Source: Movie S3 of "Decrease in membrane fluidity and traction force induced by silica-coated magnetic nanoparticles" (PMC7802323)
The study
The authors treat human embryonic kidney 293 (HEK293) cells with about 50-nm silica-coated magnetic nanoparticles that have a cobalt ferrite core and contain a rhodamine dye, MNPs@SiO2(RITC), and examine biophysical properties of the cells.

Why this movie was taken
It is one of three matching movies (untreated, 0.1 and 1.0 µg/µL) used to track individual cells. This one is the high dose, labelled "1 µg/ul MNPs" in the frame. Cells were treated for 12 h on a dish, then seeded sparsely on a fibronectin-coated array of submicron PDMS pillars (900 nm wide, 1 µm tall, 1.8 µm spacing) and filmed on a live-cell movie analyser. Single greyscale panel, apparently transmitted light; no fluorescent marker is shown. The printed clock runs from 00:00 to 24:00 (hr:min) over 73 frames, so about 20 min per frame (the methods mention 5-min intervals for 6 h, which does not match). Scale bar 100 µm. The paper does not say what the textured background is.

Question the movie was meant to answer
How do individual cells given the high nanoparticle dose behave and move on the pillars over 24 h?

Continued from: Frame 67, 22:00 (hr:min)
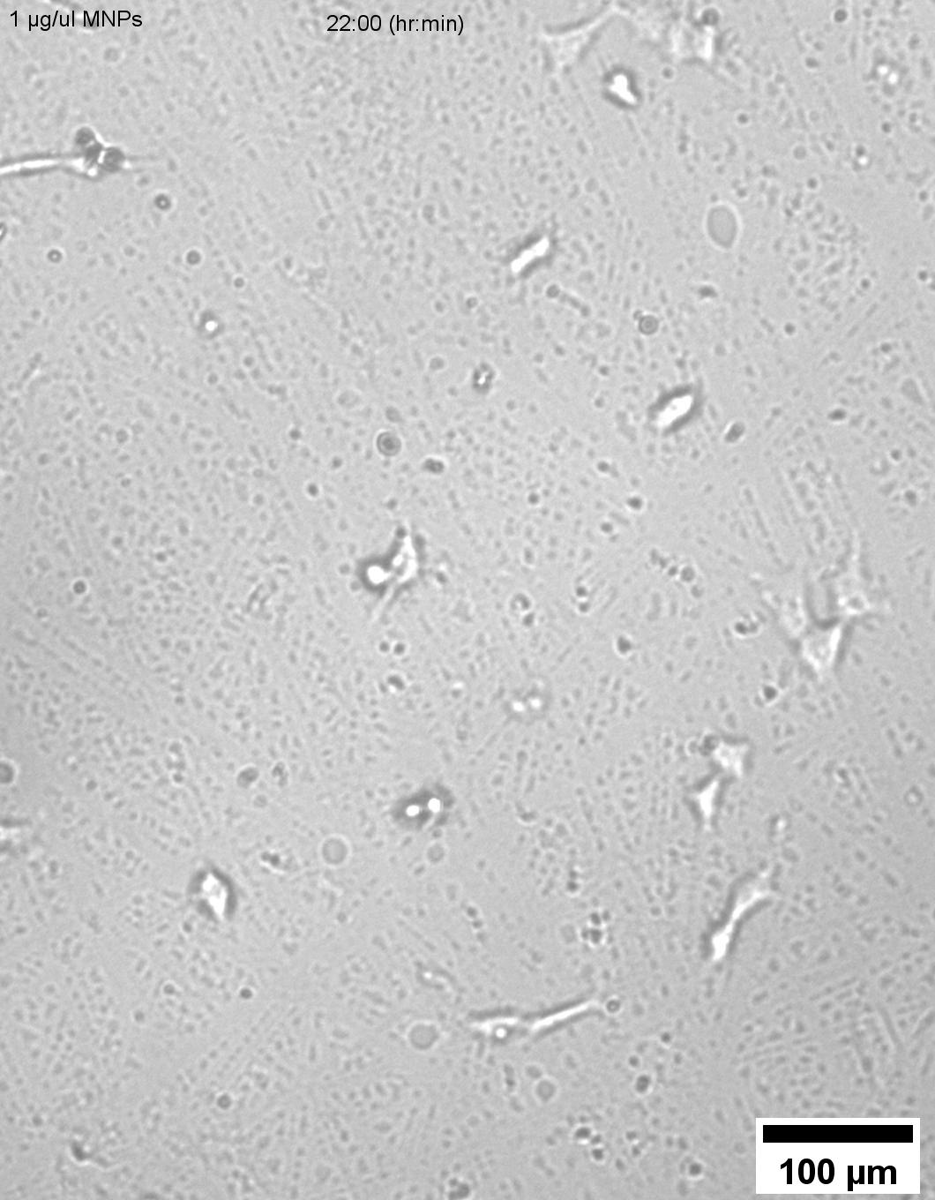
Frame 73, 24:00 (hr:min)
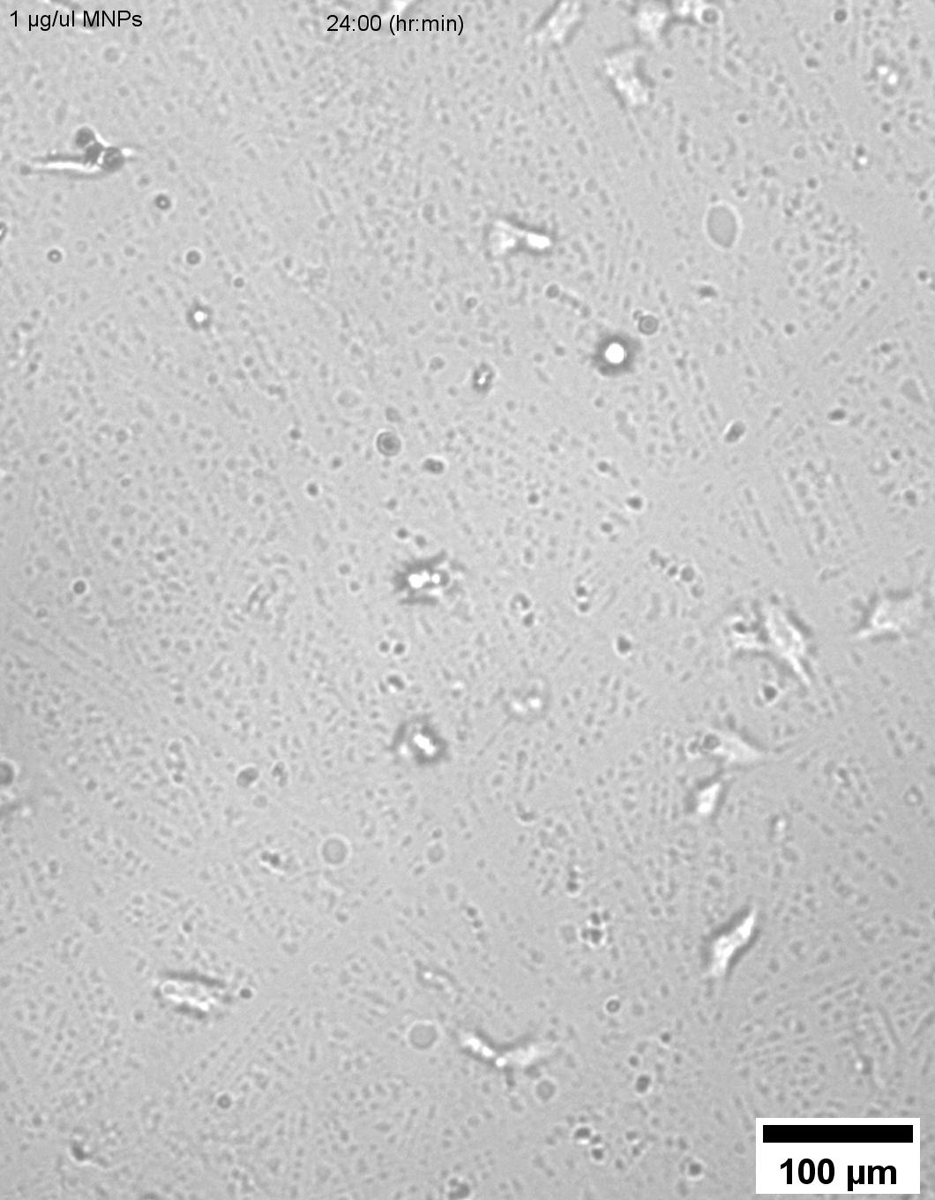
The cells end the recording still motile and contractile, but linked groups now part as well as compact. The right-hand cluster stretched until 22:40, held its outermost cell by little more than a narrow contact at 23:00, and lost it by 23:20; a gap of roughly 20–25 µm now separates them. Traction on the pillars probably overcame cadherin-type adhesion. The bottom-centre pair folded into a V yet stayed close, while the once-tethered daughters compacted together and the two-lobed body rotated and shifted about 40 µm without splitting apart. The upper-field cell that formed two bodies at 16:40 now shows two lobes joined by a waist, consistent with daughters that never parted.

The lower-left cell travelled about 65 µm, rounding partway before flattening again, so rounding does not require it to stop. The right-of-centre cell moved about 55 µm and became fully round only at 24:00; mitosis and adhesion loss both remain possible. The elongated lower right body, probably the daughters of the right-of-centre division at 12:00, shortened by about 40% within 20 min, then partly re-extended, as expected from sudden adhesion release.

No division completed here, and the two spots remain motionless. Any effect of the particles on speed or persistence needs the untreated movie.

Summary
HEK293 cells probably grip fibronectin-coated pillars through integrins, push out actin-driven protrusions and shorten by actomyosin contraction; no marker shows these molecules. Most cells began round, and by 01:40 many had become flattened, pointed or spindle-shaped, while others were still landing. Spreading stayed reversible, with cells switching among round, branched and elongated forms for 24 h. From about 05:20 some cells clearly migrated, often in bursts, in differing directions and at up to roughly 25–38 µm/h over selected intervals. About fourteen rounded cells formed two bodies, fitting division: near 03:40, 04:20, 07:40, 09:20, 10:40, 12:00 (two), 14:20, 14:40, 16:20, 16:40, 18:20, 19:00 and 19:40. In several, the daughters regained angular or branched edges, fitting cytokinesis followed by renewed adhesion. Neighbours joined, compacted, stretched and sometimes parted, as expected if cell–cell adhesion competes with traction; two upper-right cells that merged into one compact body at 08:00 reopened as two by 13:20. One cell probably died at 16:40–17:00. At 24:00 many cells were spread or paired, others rounded, so the particle-loaded population remained adherent, contractile and motile.

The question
The movie answers the question partly. It clearly shows that cells given the high dose can attach, spread, migrate and, very probably, divide on the pillars. Frames 00:00–01:40 show spreading, 05:20–10:20 show migration, 07:20–08:00 show a division, and 22:00–24:00 show continued travel. Movement was intermittent, without an evident common direction, and was mixed with rounding and contact with neighbours. Rough tracking from 04:00 gave mean steps of about 6.5 µm per 20 min here and about 5 µm in both the untreated and low-dose movies, so slowing is not evident. With one field per dose, different cell numbers and flat cells easily missed, this does not establish an effect in either direction. Other work with these particles found less spreading and smaller paxillin adhesions in HEK293 cells, with no loss of viability at 12 h [PMC7672867]; visible spreading here does not contradict a partial defect. Cells leaving view, merging outlines and 20-min gaps make some tracks uncertain, and particle load per cell is not visible.

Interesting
First, several cells rounded without dividing and some moved while round (13:40–15:00, 22:00–24:00). Partial loss of substrate adhesion can itself trigger actomyosin-dependent rounding in interphase cells [PMC10165398], which could explain this. I am confident of the rounding, not of its cause; live actin, paxillin and histone reporters, with pillar-deflection measurements, would separate adhesion loss from mitosis.

Second, the pair from the 03:40 division apparently stayed associated to 24:00, despite tethering, pivoting and travelling. Cadherins or a persistent intercellular bridge could hold them. I am moderately confident, as tracking is by shape; E- and N-cadherin and midbody labelling, plus calcium chelation, would test this.

Third, two new bodies often closed into one outline within 20–60 min (09:20, 10:40, 14:40, 16:20, 16:40). The 16:20 pair reopened as two pointed cells, so closing can be simple compaction, whereas the 14:40 cell faded and left two motionless spots by 17:00, perhaps failed cytokinesis followed by lytic death. Confidence is moderate for death and low for failed cytokinesis; nuclear, membrane and permeability dyes could resolve both, and counts across doses would test for a particle effect.

